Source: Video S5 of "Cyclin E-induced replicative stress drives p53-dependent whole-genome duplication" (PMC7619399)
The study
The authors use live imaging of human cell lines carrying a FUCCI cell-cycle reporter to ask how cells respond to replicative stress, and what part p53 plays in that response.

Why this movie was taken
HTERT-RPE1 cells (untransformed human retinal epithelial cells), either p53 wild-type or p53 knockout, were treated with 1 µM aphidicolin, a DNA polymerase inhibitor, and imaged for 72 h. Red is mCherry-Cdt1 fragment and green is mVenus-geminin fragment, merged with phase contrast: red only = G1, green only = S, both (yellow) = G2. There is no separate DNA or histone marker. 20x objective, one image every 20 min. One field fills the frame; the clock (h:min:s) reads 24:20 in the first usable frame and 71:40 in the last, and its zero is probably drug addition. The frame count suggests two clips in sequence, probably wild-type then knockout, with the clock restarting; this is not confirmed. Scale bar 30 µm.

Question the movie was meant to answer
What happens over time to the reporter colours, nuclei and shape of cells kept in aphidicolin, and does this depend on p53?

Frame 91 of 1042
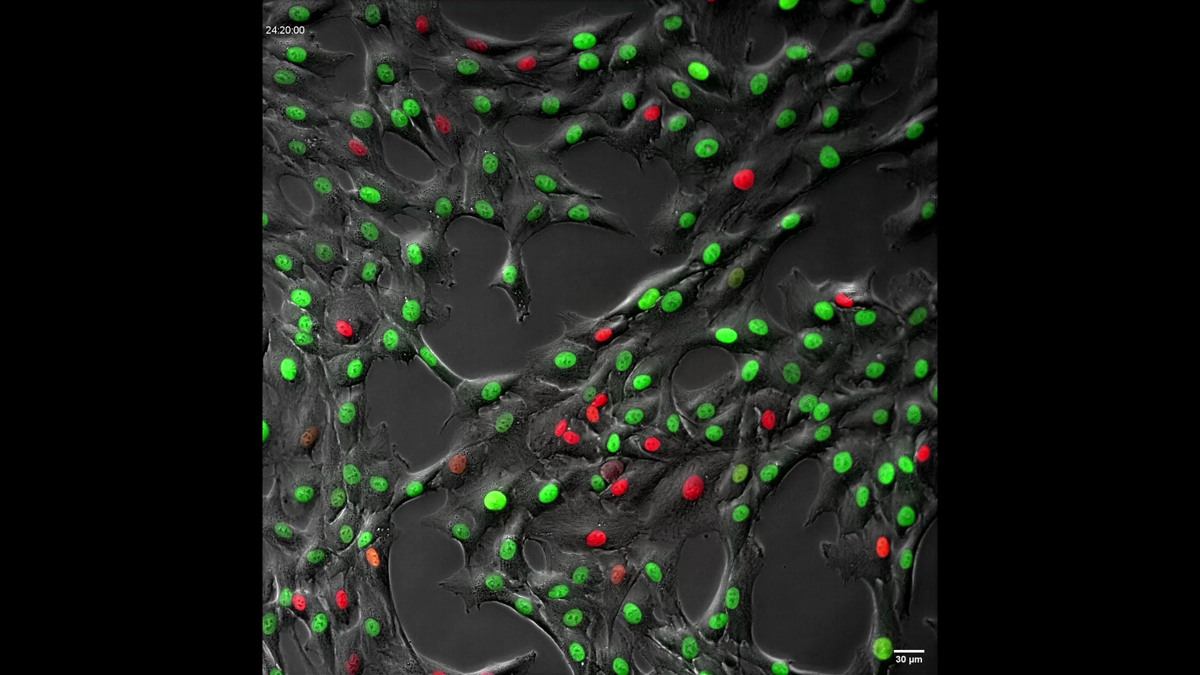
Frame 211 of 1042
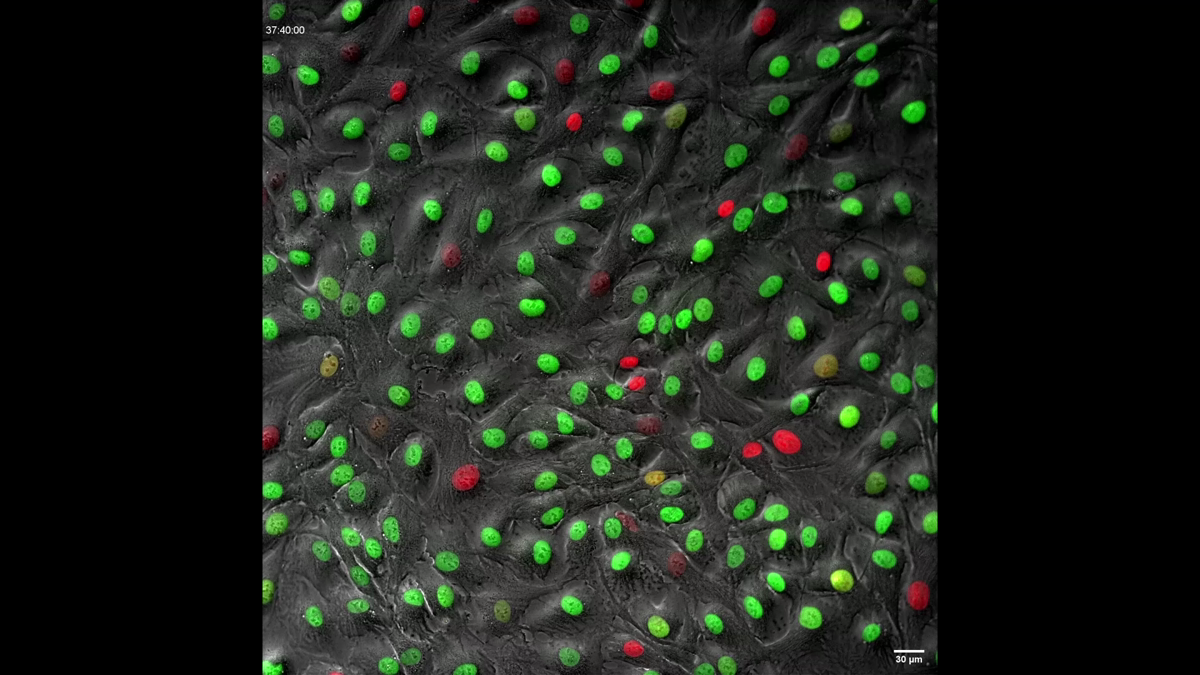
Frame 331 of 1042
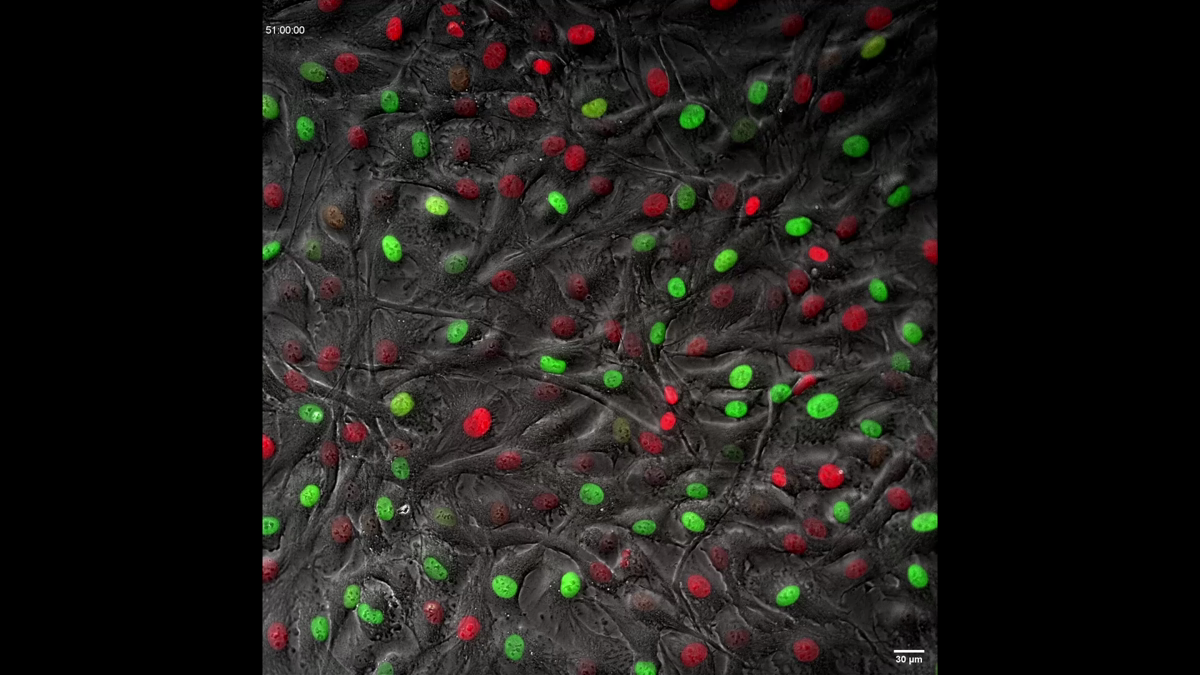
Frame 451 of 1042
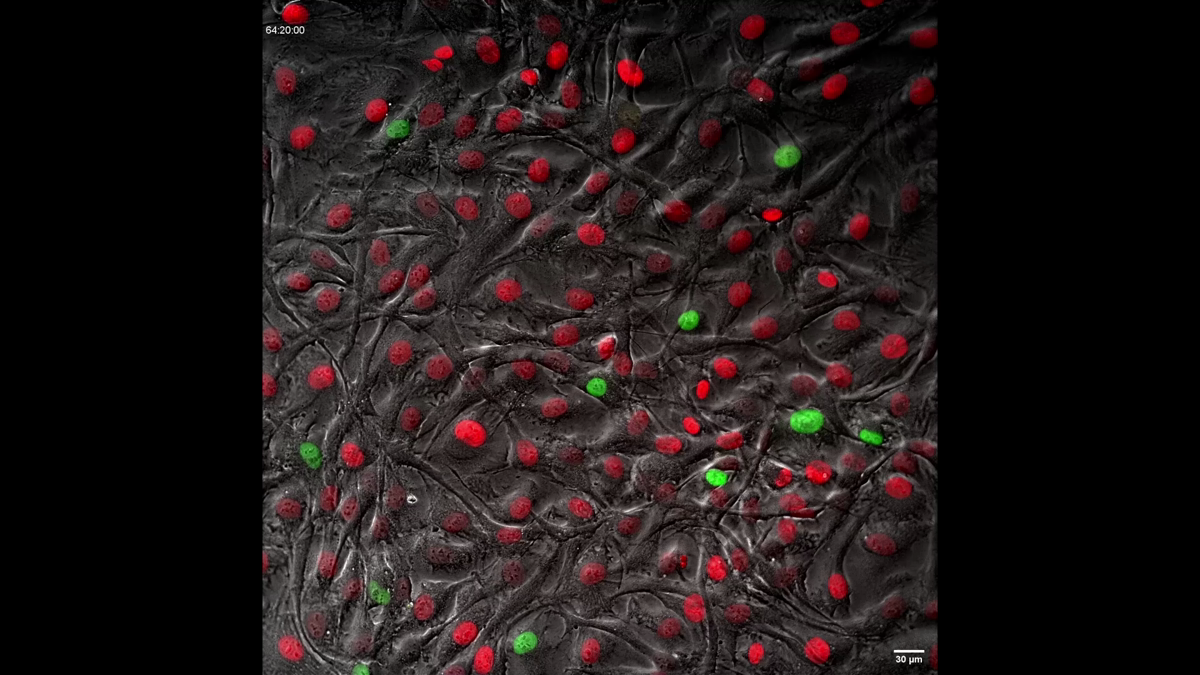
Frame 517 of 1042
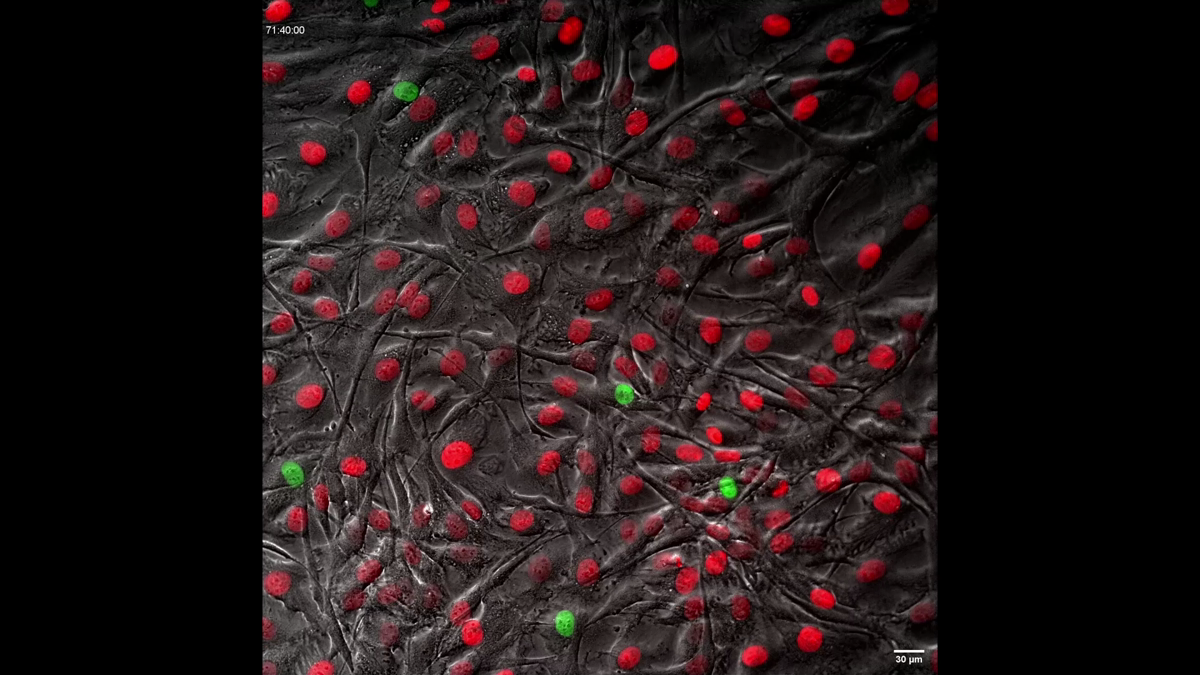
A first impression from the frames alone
An already enlarged p53 wild-type cell enters S phase late and leaves it again without dividing: a candidate endocycle. Seen: a large Cdt1-only nucleus can be followed at low sampling from 24:20. It gains geminin at about 42:20, is geminin-only by 45-46 h, stays bright until about 66 h, and is Cdt1-only again by about 69 h. No rounding or daughter is seen. The notes describe the large cell entering S and the very large late holdout separately; their positions across the sheets match, so they are very probably one cell. Known: skipping mitosis after replication leaves a cell with doubled DNA. Inference: if the large nucleus at 24 h came from an earlier skipped mitosis, this would be a second round of S phase without division, so p53-dependent withdrawal could be a route to polyploidy and not a permanent stop. The cell could instead have been a large G1 cell making its first S entry.

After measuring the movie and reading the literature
Big-nucleus cell: late S phase, then skipped division
One human cell with an unusually large nucleus started S phase about 42 hours into a DNA-copying inhibitor and later lost its S/G2 marker without a visible division, which is the single skipped division the paper already describes; nothing seen shows that it had skipped one before.

Two tests would settle the claim and neither can be run: this cell's DNA content and its first 24 hours in drug. What follows is what the movie can say about one cell.

The cell is real and can be followed. At 24 h one nucleus in the p53 wild-type sheet has twice the area of the typical Cdt1-only nucleus (497 against a median of 246.5 pixels, largest of 28). It can be tracked through 131 consecutive images with no jump, abrupt shrinkage or visible rounding. It gains geminin from about 40-42 h, has more geminin than Cdt1 from 44 h, stays bright until about 66 h and then loses geminin over roughly two hours. The first reader's two descriptions are one cell. One part is wrong: it does not become Cdt1-only again. Both colours are near background from about 69 h to the end; the large red nucleus nearby is another cell.

What is seen is one S entry and one geminin loss. A second round needs the large nucleus to be the product of an earlier skipped mitosis. Three measurements speak against that. Late first entry is ordinary: 15 of 27 initially red tracks make a real S entry by eye, including this one. Cells seen to skip mitosis refill Cdt1 slowly: 0 of 39 clean tracks reach 100 within 16 h and 4 of 35 within 20 h, whereas this cell is at 101 at 24 h. And no cell that turned red during the clip entered S again: 0 of 168 tracks, or 0 of 74 strictly linked bypasses. Those tracks include fragments and the linked set misses long dark gaps.

Other evidence leaves the door open. The nucleus is the size expected of a 4N cell. A few dim red nuclei at 24 h could be early bypass products. And the paper's Fig S7A marks 3.87% of cells beyond 4N after 72 h in aphidicolin, which could be replicated pre-existing tetraploids or rare endocycles.

The ordinary reading, a large G1 cell, diploid or already tetraploid, entering S late and bypassing mitosis once, is about 83% likely. Its ploidy and the cause of its size are untested.

Bypass in these cells and this video is reported in the source paper, which treats the resulting cells as senescent-like but reversible by cyclin E or by loss of Rb, p53 or p21. Tetraploid RPE1 cells passing through a first S phase are published, as is a true second S phase in sustained drug in MCF7 cells. What is left is a single-cell example of a known event; the endocycle reading keeps about 8%.

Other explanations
1. Tetraploid before the drug, then one S phase (about 43%, inside the committed reading). For: area and total Cdt1 about twice those of small G1 cells; untreated RPE1 in S3 has 0-5 red objects of 29-92 per frame at >=1.75x median, possibly merges; the S5E 0 h bar is small but above zero; replication would put it in the >4N gate of S7A. Against: no DNA measurement.

2. Diploid G1 cell that grew large (about 40%, inside the committed reading). For: its own nucleus grew 38% while red (497 to 688 px) and the field median rose from 279 to 458 px. Against: already the extreme outlier at 24 h.

3. Drug-induced bypass before 24 h, then a second S phase (about 10%). For: size; dim red nuclei at 24 h; 3.87% >4N in S7A. Against: Cdt1 timing and 0 of 168 / 0 of 74 re-entries.

4. Geminin loss is death or focus loss rather than bypass (about 5%). For: Cdt1 never returns in the 3.7 h left. Against: flat, in place, neighbours in focus; 36 of 84 linked fading nuclei also took >=3.7 h to redden and 21 of 105 were never linked to a red nucleus (approximate).

5. Two cells, or a hidden mitosis (<2%). Against: the continuous track.

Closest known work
Nearest: PMC7619399 (source, opened). Same cells, drug and video; reports S/G2 then geminin loss without mitosis. Left over here: only that one outsized nucleus did it after a late S entry, n = 1.

PMC3277280 (opened): Fucci2 NMuMG cells in etoposide go green to red without division, giving large red tetraploid nuclei, mostly one round in 96 h. Different drug and line; has DNA content.

PMC8986533 (opened): tetraploid RPE-1 cells made by endoreplication, slippage or cytokinesis failure cycle through a first interphase; many then arrest in a LATS2-p53-dependent way. Tetraploidy induced differently.

PMC12871375 (opened, preprint): 20% of tracked MCF7 cells entered a second S phase from polyploid G0 in sustained talazoparib. The true version of the proposed event, in other cells and drug.

PMC12316910 (opened): RPE1 FUCCI, G2 DNA damage gives bypass and tetraploid G1 arrest.

PMC554097 (opened): in human diploid fibroblasts, tetraploidy or size alone does not arrest G1.

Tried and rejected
- Two cells or hidden mitosis: rejected by the track.
- Cdt1 return by 69 h: rejected by photometry; the automatic link jumped to a neighbour after 68 h.
- Post-bypass re-entry anywhere in the clip: none. Positive control inspected by eye: 15 of 16 flagged entries real, 1 swap, two at the frame edge. S6 +dox control (39 events) was not checked by eye and includes small proliferating nuclei.
- The 74 linked bypasses are a biased subset: links break in dark gaps over about 1.7 h. My first lag (median 1 h) had that bias; the gap-tolerant median is 1.67 h.
- Cdt1 refill recomputed with stricter tracks because the first version contained bright outliers.
- Tetraploid baseline from S3/S4 nuclear size: too rough.

